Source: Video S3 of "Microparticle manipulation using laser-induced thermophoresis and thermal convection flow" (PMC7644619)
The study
The authors focus a continuous 808 nm laser on a cluster of single-walled carbon nanotubes (SWNTs), which absorbs the light and heats the surrounding liquid. They study how suspended polystyrene beads and living cells respond, in a sealed glass chamber about 100 µm high with untreated surfaces.

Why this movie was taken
It is the test with biological cells, after experiments with beads alone. The sample is Jurkat cells (human T-cell line, clone E6-1), 1.54 µm polystyrene beads added as indicators, and SWNT clusters, in RPMI1640 medium. Single panel, unlabelled greyscale reflected-light view through a 10× objective; no fluorescent markers. The laser spot is about 2.5 µm (x) by 52.9 µm (y) and is not marked in the frames. Incident power was probably up to 180 mW, as in the bead experiments. Recorded at 20 frames per second for 30 s, shown in real time. No printed clock; whether the laser is on from the first frame is not stated. Scale bar 10 µm.

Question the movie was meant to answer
Do cells and beads change position when a nearby SWNT cluster is heated by the laser, and if so, how and where?

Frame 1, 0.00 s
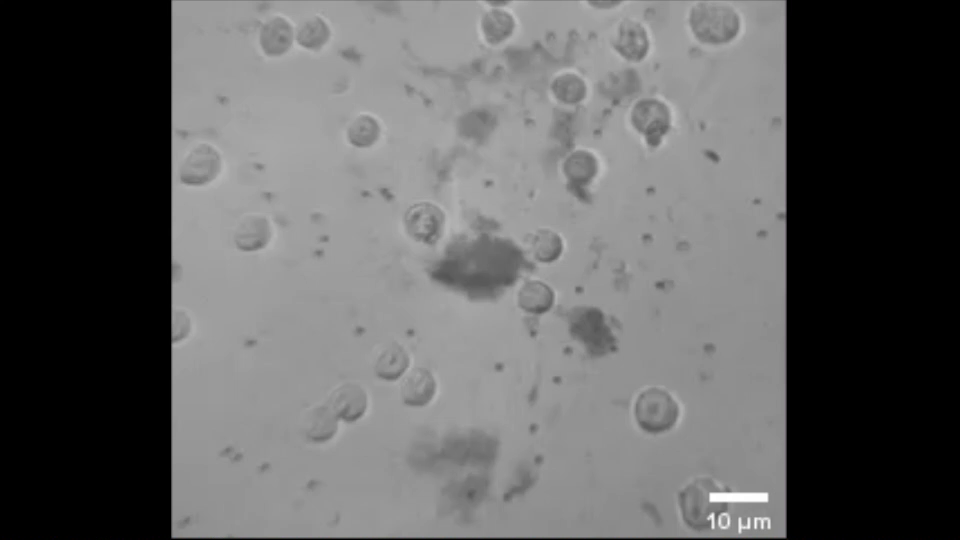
These Jurkat cells are suspension-grown T cells, so on untreated glass they stay round and unspread, with smooth outlines and granular interiors. They have no flagella or cilia, and even the fast crawling of T cells in lymph nodes averages only a little over 10 µm per minute [PMC4865483]. Any displacement of many micrometres within 30 s would therefore mean that the medium, or a force generated by heat, is carrying them. Slightly denser than medium, they normally settle toward the chamber floor, where weak contact with glass could hold some back. The small dark polystyrene beads serve as passive tracers, comparing how objects of different size and surface respond.

The nanotube clusters are the potential heaters. Absorbed laser light would warm nearby liquid, and the temperature gradient could drive buoyant convection, thermophoresis or flow along the glass; strong heating could also nucleate a bubble or injure cells.

For now the cells are scattered singly and in pairs, without a ring or depleted zone around the large central cluster. Three cells lie beside it, one on one flank and two on the other, and a few elsewhere carry dark material, probably nanotube fragments. Blurred clusters probably lie at other depths. No bubble or obvious blebbing is visible, but one frame cannot show whether heating or flow has already begun.

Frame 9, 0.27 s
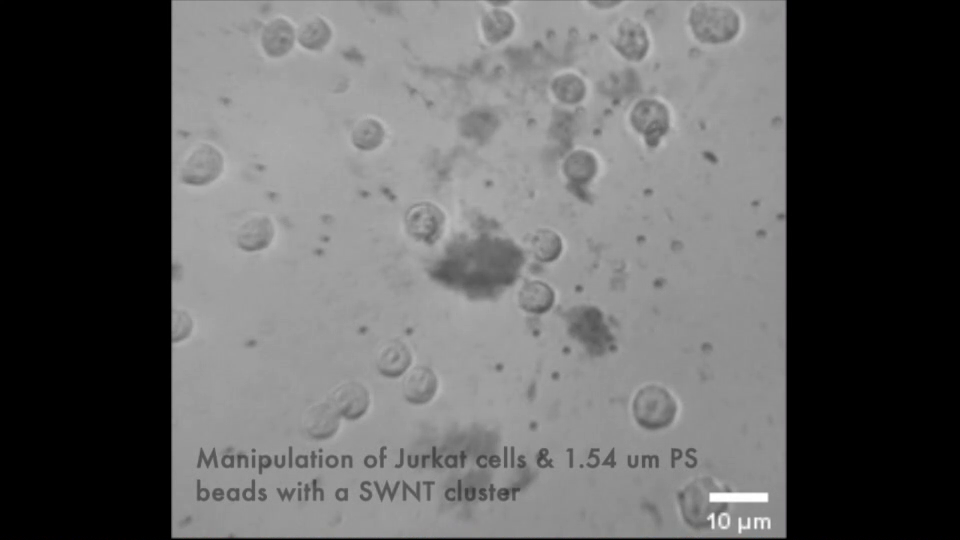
The medium is probably already circulating around the central nanotube cluster, inward along the glass and outward at another height. Free Jurkat cells on opposite sides converge: a single cell on one flank moves about 1 µm, while the neighbouring pairs and a large cell on the far side shift roughly 0.3-0.7 µm. Opposing directions exclude stage drift, and 1-4 µm/s is far too fast for crawling. Some tracer beads also move inward, so the drive need not involve any cellular response.

Between the two attached cells a dark fragment at the cluster's edge, probably nanotubes, goes the other way, about 1.4 µm outward. Heated liquid rising above the cluster, drawing in cooler liquid near the floor and spreading outward higher up would explain both directions, and implies the laser is on. Thermally driven slip along the glass could contribute; no bubble is seen.

The three cells beside the cluster and several others, including two carrying dark material, barely move, as do some beads. Adhesion, contact with the cluster or slower local flow could hold them. The cells remain round, without visible blebbing.

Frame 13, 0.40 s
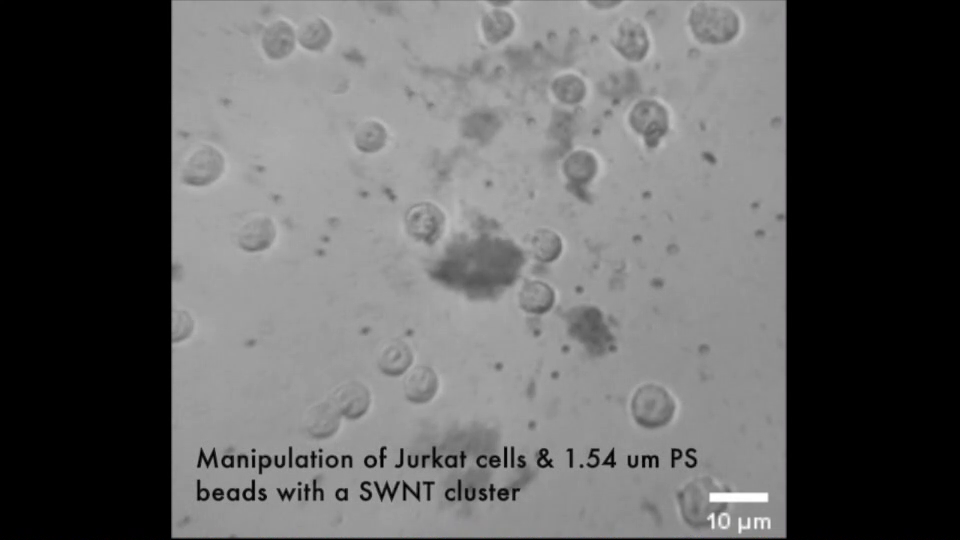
The inward transport continues, so the medium is probably still carrying free cells along the glass toward the heated nanotube cluster. The lone Jurkat cell on one flank moves about another 0.6 µm, while the large cell on the opposite side approaches by about 0.4 µm. The interval is too short to call this acceleration. Cells in the outlying pairs move only about 0.1-0.4 µm, perhaps because of distance, drag or contact with the glass.

Beads converge too, several by about 0.5 µm and one by nearly 1 µm. Brownian motion could add a few tenths of a micrometre to each bead's step, but much less to a cell's, making the cells' opposed movement the stronger evidence. Some of the faster beads look defocused while several sharper ones stay put, probably because liquid slows near the glass or beads stick there.

The dark fragment leaving the cluster moves about another 0.5 µm outward between the two attached cells and is losing contrast, as if it is rising out of focus. The cells at the cluster remain held, with no bubble or visible blebbing.

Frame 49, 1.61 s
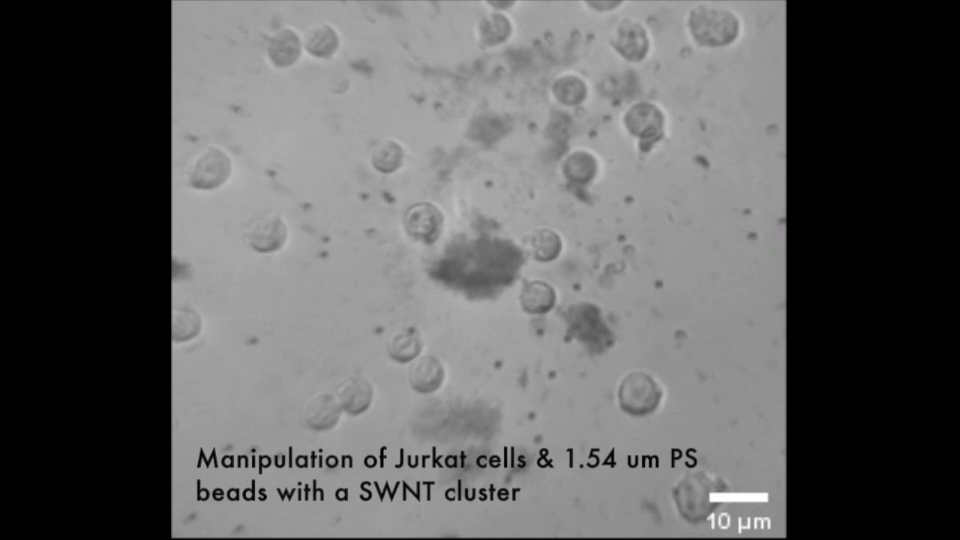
The medium keeps sweeping loose material toward the central nanotube cluster near the glass, while liquid at another height carries a fragment away. The lone Jurkat cell on one flank travels about 4.7 µm and the large cell opposite about 3.2 µm, averaging 3.9 and 2.6 µm/s with no sign of acceleration. The outlying pairs now clearly move inward too, by about 1-3 µm. Distant cells tend to lag, as expected if inflow converges on a heat source, but uneven speeds at similar distances suggest differences in height or contact with the glass.

Beads move up to about 7 µm inward, and a defocused nanotube clump approaches by roughly 4 µm. The dark fragment shed from the cluster's edge passes out between the two attached cells, covering about 5 µm at 4.4 µm/s and blurring as it goes. Inward at one focus and outward at another is what a convection roll would give; thermophoresis alone would not send inert objects both ways so fast.

The cells touching the cluster and some sharp beads stay put, probably stuck. One cell carrying dark material, earlier judged nearly still, creeps inward about 1 µm. The moving cells remain round, so they appear to be passive cargo.

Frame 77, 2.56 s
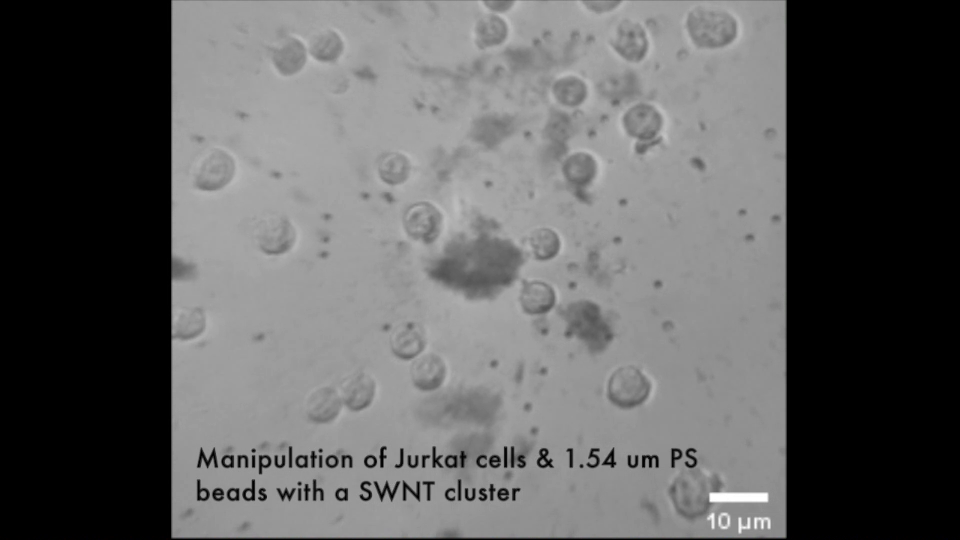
The heated medium is probably still drawing free cells inward, but the inflow is no longer equally fast for all of them. The large Jurkat cell advances another 2.3 µm, close to its earlier pace at about 2.4 µm/s. The lone cell approaching the opposite flank also covers about 2.3 µm, but averages roughly 2.4 µm/s instead of 3.9. It may be entering slower liquid near the cluster and its attached neighbour, dragging on the glass, or meeting a thermophoretic push away from the heat; a general weakening of the flow is less likely because the large cell barely slows.

The inner member of the nearer pair makes only about 0.7 µm and comes to rest over two beads, with open medium still between it and the cluster. Other paired and outlying cells move about 0.5-1.7 µm. On the lone cell's flank, one bead covers nearly 4 µm while beads beside its path barely move, so height and sticking probably matter as much as distance. The blurred nanotube clump comes in about 2.5 µm, again supporting shared flow.

The cluster-bound cells stay held and the transported cells remain round. No bubble has formed, and cells have not yet gathered into a ring.

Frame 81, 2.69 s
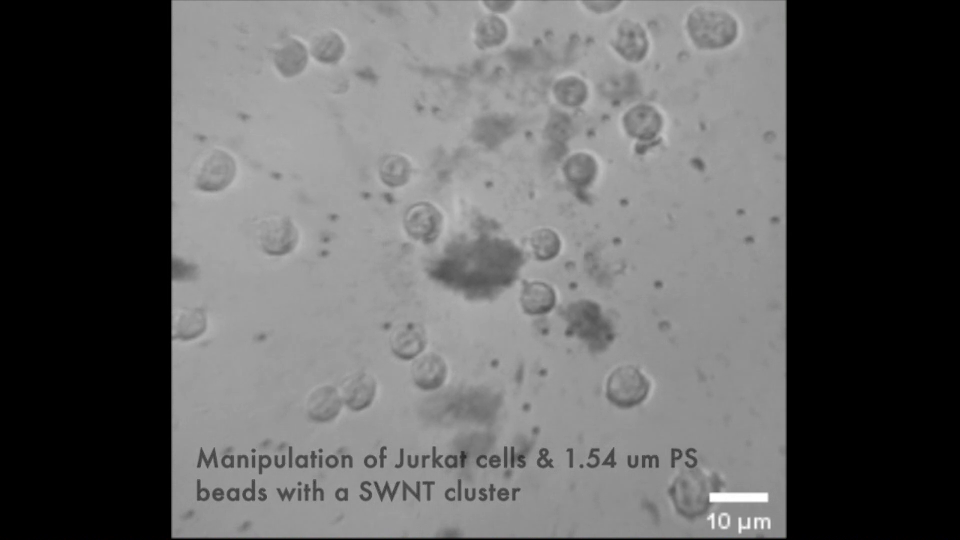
The medium is still carrying free Jurkat cells toward the central cluster, with no change in the pattern over this 0.13 s. The lone cell nearing its attached neighbour and the large cell on the opposite flank each advance about 0.2-0.4 µm, roughly the pace of the preceding second. Steps this small cannot show whether the lone cell is still slowing.

The beads show how patchy the transport is. On one flank, a bead covers about 1 µm, near 8 µm/s, while the two beads next to it hardly move. A gradient shared by all three would not easily produce that contrast, so the fast bead probably rides in quicker liquid above the glass while the others are stuck or lie in the slow layer against it. Brownian motion adds only a few tenths of a micrometre.

The cells at the cluster stay held, the nearby pairs barely shift, and no bubble or blebbing appears.

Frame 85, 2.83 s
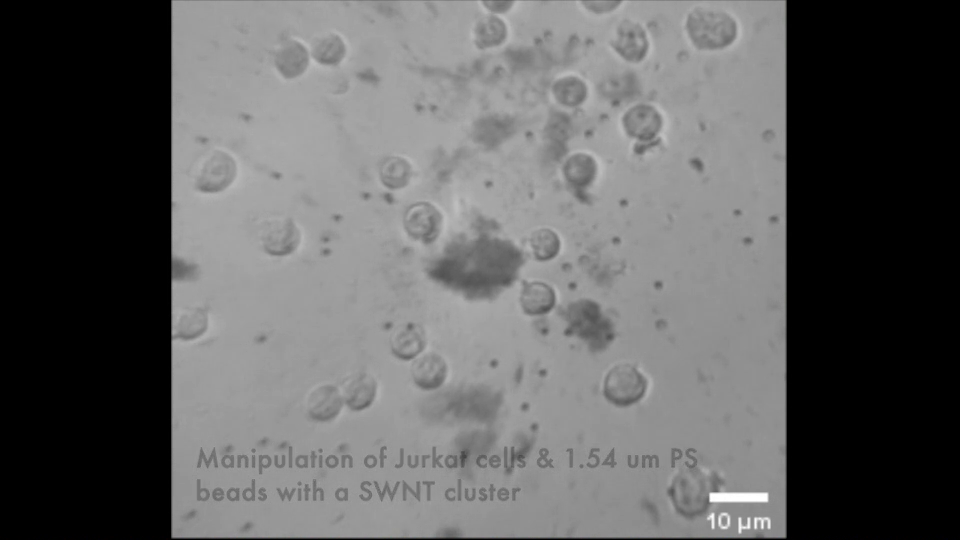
The medium continues its inward drift toward the central cluster, with no new phase over this 0.13 s. The large Jurkat cell advances about 0.5 µm and the lone cell on the opposite flank about 0.3 µm. A cell farther out on the lone cell's side also comes in by roughly 0.4 µm. Neighbouring pairs shift 0.3 µm or less.

The beads again sort by mobility. On the large cell's side, two pale, ring-like beads that are out of focus move inward by about 0.6 µm, while sharp dark beads close to them stay put. This fits quicker liquid at another height and slow or stuck beads near the glass. The fast bead flagged last time covers only about 0.6 µm now, near 5 µm/s, so its 8 µm/s step probably included some Brownian motion or measurement error.

The cells touching the cluster remain held, and no cell shows visible blebbing.

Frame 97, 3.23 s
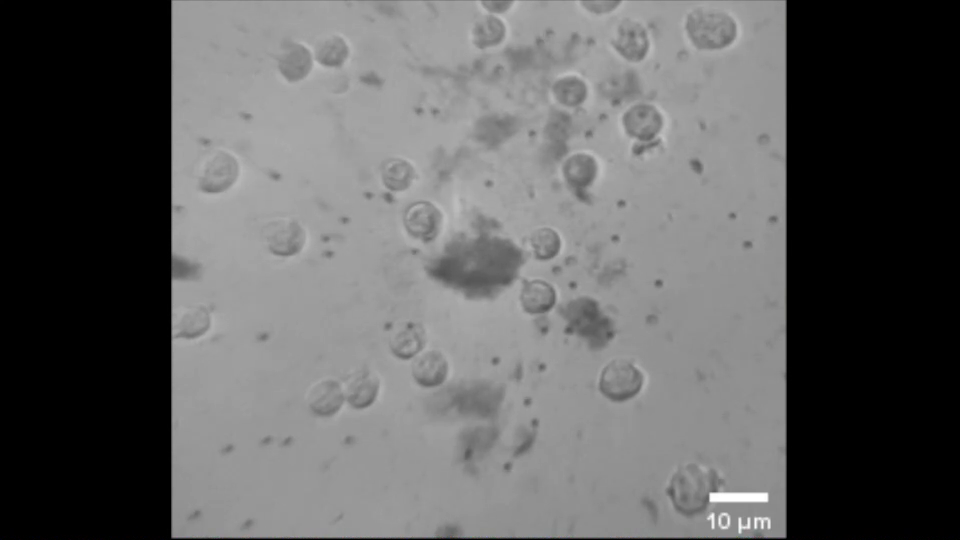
The medium keeps carrying free cells inward, and over these 0.4 s their speeds diverge more clearly. The large Jurkat cell advances about 1.1 µm, near 2.8 µm/s, whereas the lone cell approaching its attached neighbour covers only about 0.5 µm, near 1.3 µm/s. Farther out on that flank, another free cell moves almost 1 µm, so the lone cell's slowing looks local rather than a fading of the whole flow. Drag on the glass, or hydrodynamic resistance near its neighbour and the cluster, is a likely cause.

Cells in the outlying pairs come in by roughly 0.4-0.9 µm, their members staying side by side. Among the beads, a pale defocused one beyond the large cell travels nearly 2 µm, almost 5 µm/s, while a sharp one nearby hardly moves. This again suggests faster liquid at another height and stuck or near-wall beads, though it does not rule out thermophoresis.

The cluster-bound cells remain held, and the moving cells stay round without visible blebbing.

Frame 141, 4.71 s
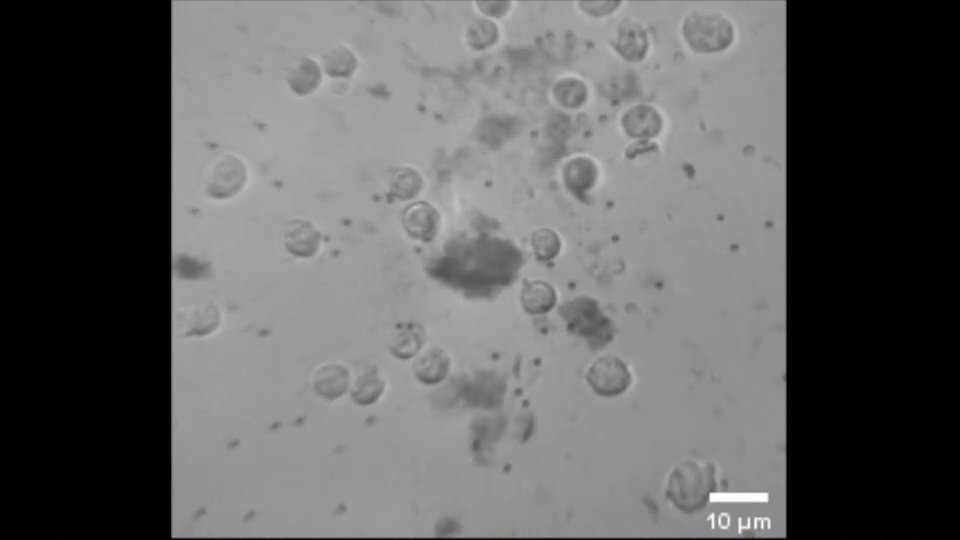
The medium still carries Jurkat cells inward, but cells nearest the nanotube cluster no longer lead. The large cell covers about 2.1 µm at roughly 1.4 µm/s, about half its previous pace, and the lone cell opposite keeps a similar speed. Farther out, a free cell and one member of a pair still make about 2 µm/s. This argues against a general collapse of flow; inflow turning upward near the heater could weaken motion along the floor, as could wall drag, neighbouring objects or thermophoresis directed away from the heat.

The lone cell has nearly reached its attached neighbour, beside beads that had barely moved. Across the cluster, the blurred fragment that left the cluster's edge keeps going outward, about 7 µm at nearly 5 µm/s, while sharp beads close to its path come in or stay put. Outflow at another height therefore continues alongside the inflow.

Another pair pivots: one cell travels about 3 µm while its partner moves about 1 µm, probably because flow or adhesion acts unequally. Defocused beads travel 3-4 µm while sharp ones stay put. Cluster-bound cells remain held, with no bubble or blebbing visible.

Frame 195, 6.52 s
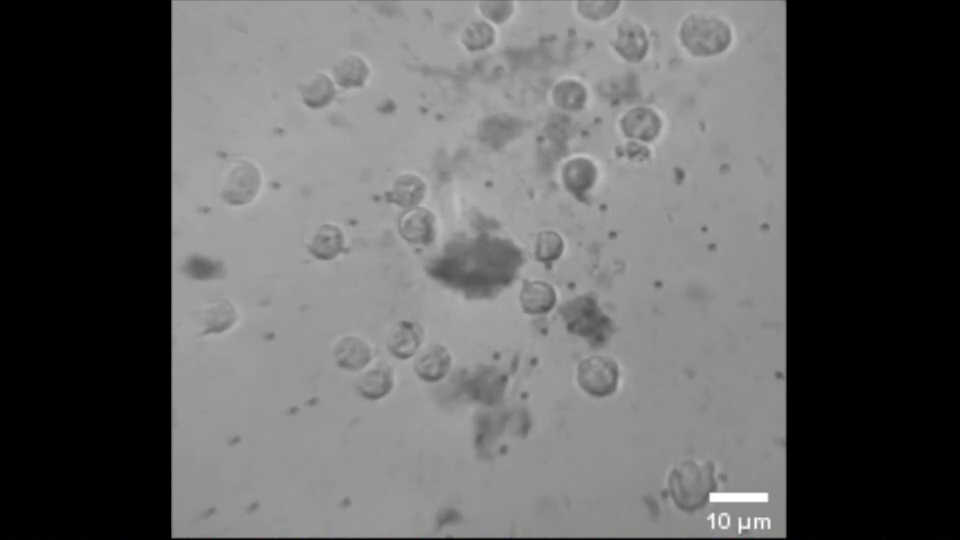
The heated medium is probably still driving inflow, and arriving Jurkat cells are beginning to collect against cells already at the cluster. The lone cell meets its neighbour at about 5.3 s after advancing only about 1 µm. That neighbour, held until now, is then displaced about 1 µm sideways along the cluster's edge, so its anchorage was not rigid; the timing suggests a push from the newcomer.

Farther out, the next free cell covers about 4.1 µm, near 2.3 µm/s, so slowing is again confined to cells close in. In one outlying pair, a cell swings about 6 µm around a partner that moves about 2 µm, suggesting that the partner drags on the glass or that they adhere. The large cell moves nearly 2 µm toward a second, blurred nanotube clump, which may itself be heated or may deflect it.

Two things happen without cell transport. One cell's dark load, swinging round it since the start, now separates. One of the two cells across the cluster flattens on the side facing the heater, which could be rotation, a tether to the nanotubes or early injury.

Several beads travel 3-5 µm inward while others stay put, and the blurred fragment moves another 7 µm outward. No bubble is visible.

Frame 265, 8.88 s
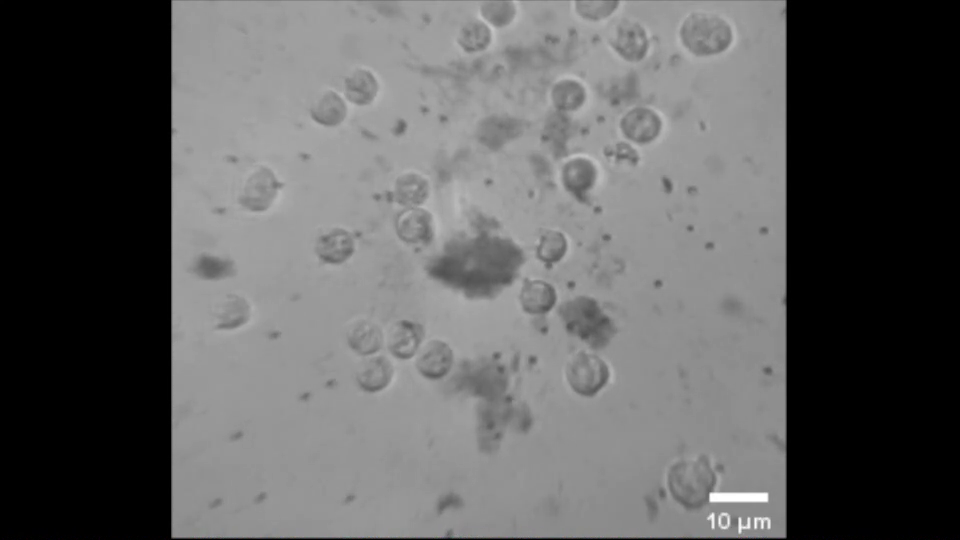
The inflow, probably heat-driven, is packing Jurkat cells into a group, as arrivals are stopped by cells that stay put. In the outlying pair that had been pivoting, one cell swings nearly 4 µm inward while its partner moves about 1.4 µm. It stops by about 7.7 s against a held cell of the next pair, leaving four cells side by side. Since the halt coincides with contact, steric blocking is the simplest explanation; adhesion is possible but unproven.

Elsewhere, one free cell covers about 1.6 µm, almost all before 8.1 s, then stalls beside a bead, perhaps from drag on the glass. Outer cells still come in at about 1.1-1.5 µm/s, and the large cell reaches the second clump's edge at about 0.8 µm/s. Even outer cells now seem slower than before, so some overall weakening of the flow is possible. One outer cell overtakes a bead near the glass and meets it, confirming that tracers at the wall can lag behind cells.

Across the cluster, the blurred fragment continues outward until it fades, so outflow persists. The flattened cell there shifts about 0.6 µm outward and its side facing the cluster becomes dented. There is still no bubble.

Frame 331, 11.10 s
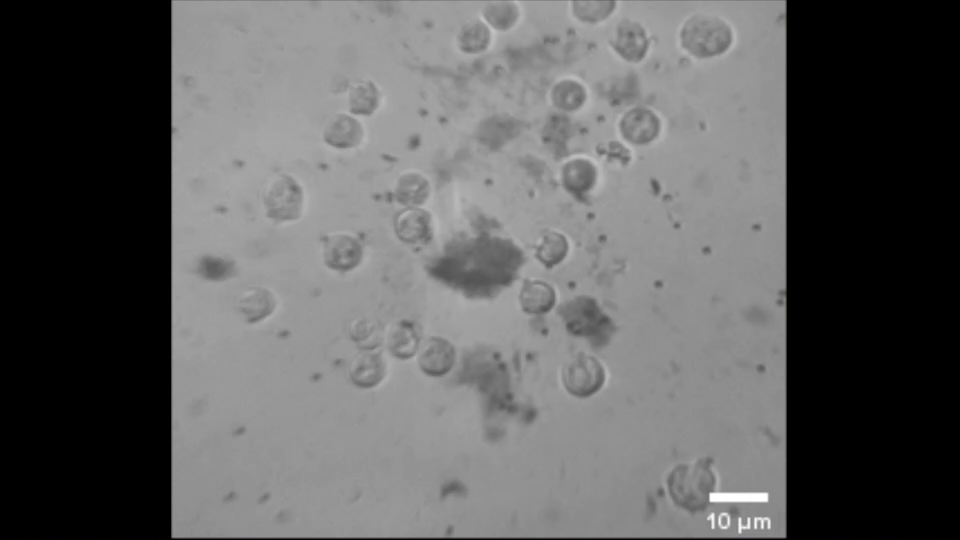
The inflow still carries outer Jurkat cells as passive cargo, and it is not fading overall. Two lone outer cells each travel about 4.5 µm inward, near 2 µm/s, faster than in the previous interval, so the suspected general weakening now looks unlikely. One overlaps the bead it met, perhaps passing over it near the glass.

Close in, contact still governs movement. The cell stalled beside a bead slips past, covering about 1.6 µm, mostly after 10 s, so its hold was weak. In the remaining outlying pair, one cell moves nearly 5 µm while its partner makes about 2 µm, turning the pair. The large cell only edges along the second clump. In the four-cell group, one member slides about 1.4 µm sideways around its neighbour, suggesting crowding rather than rigid adhesion.

Across the cluster, a faint defocused object moves 4-5 µm outward at nearly 4 µm/s, a second traveller in the outflow at another height. The attached cell whose edge had dented now shows a clear notch facing the nanotubes. Rotation, a tether or heat injury could each produce that, and nothing here distinguishes them. No bubble is seen.

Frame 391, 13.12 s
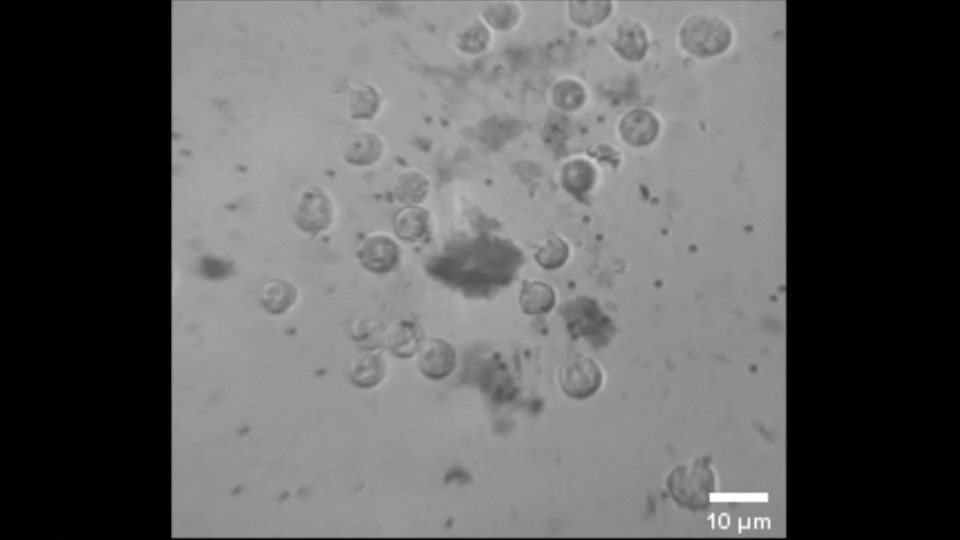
The heated medium is still drawing Jurkat cells inward, and the bound ones are giving way again. The cell that was stalled beside a bead breaks clear and travels about 6 µm, moving fastest around 12 s, at about 4 µm/s. It then slows as it curves up against the two cells at the cluster's flank, while the bead stays behind. That suggests a weak hold on glass or bead, overcome by steady drag. The large outer cell covers about 5.4 µm and the other lone cell about 4 µm, at roughly 2-2.7 µm/s, so the inflow persists.

The remaining outlying pair separates: one cell advances about 4.6 µm and its partner under 1 µm, so any adhesion between them was weak. Internal granules shift within several travelling cells, probably because they roll along the floor.

Across the cluster, most loose beads come in by 1.5-2.5 µm, yet the faint defocused object moves a further 7-8 µm outward at almost 4 µm/s, strengthening the case for return flow at another height, as in a convection cell. The notched cell beside the cluster begins to slide toward its neighbour. Neither bubble nor clear blebbing is evident.

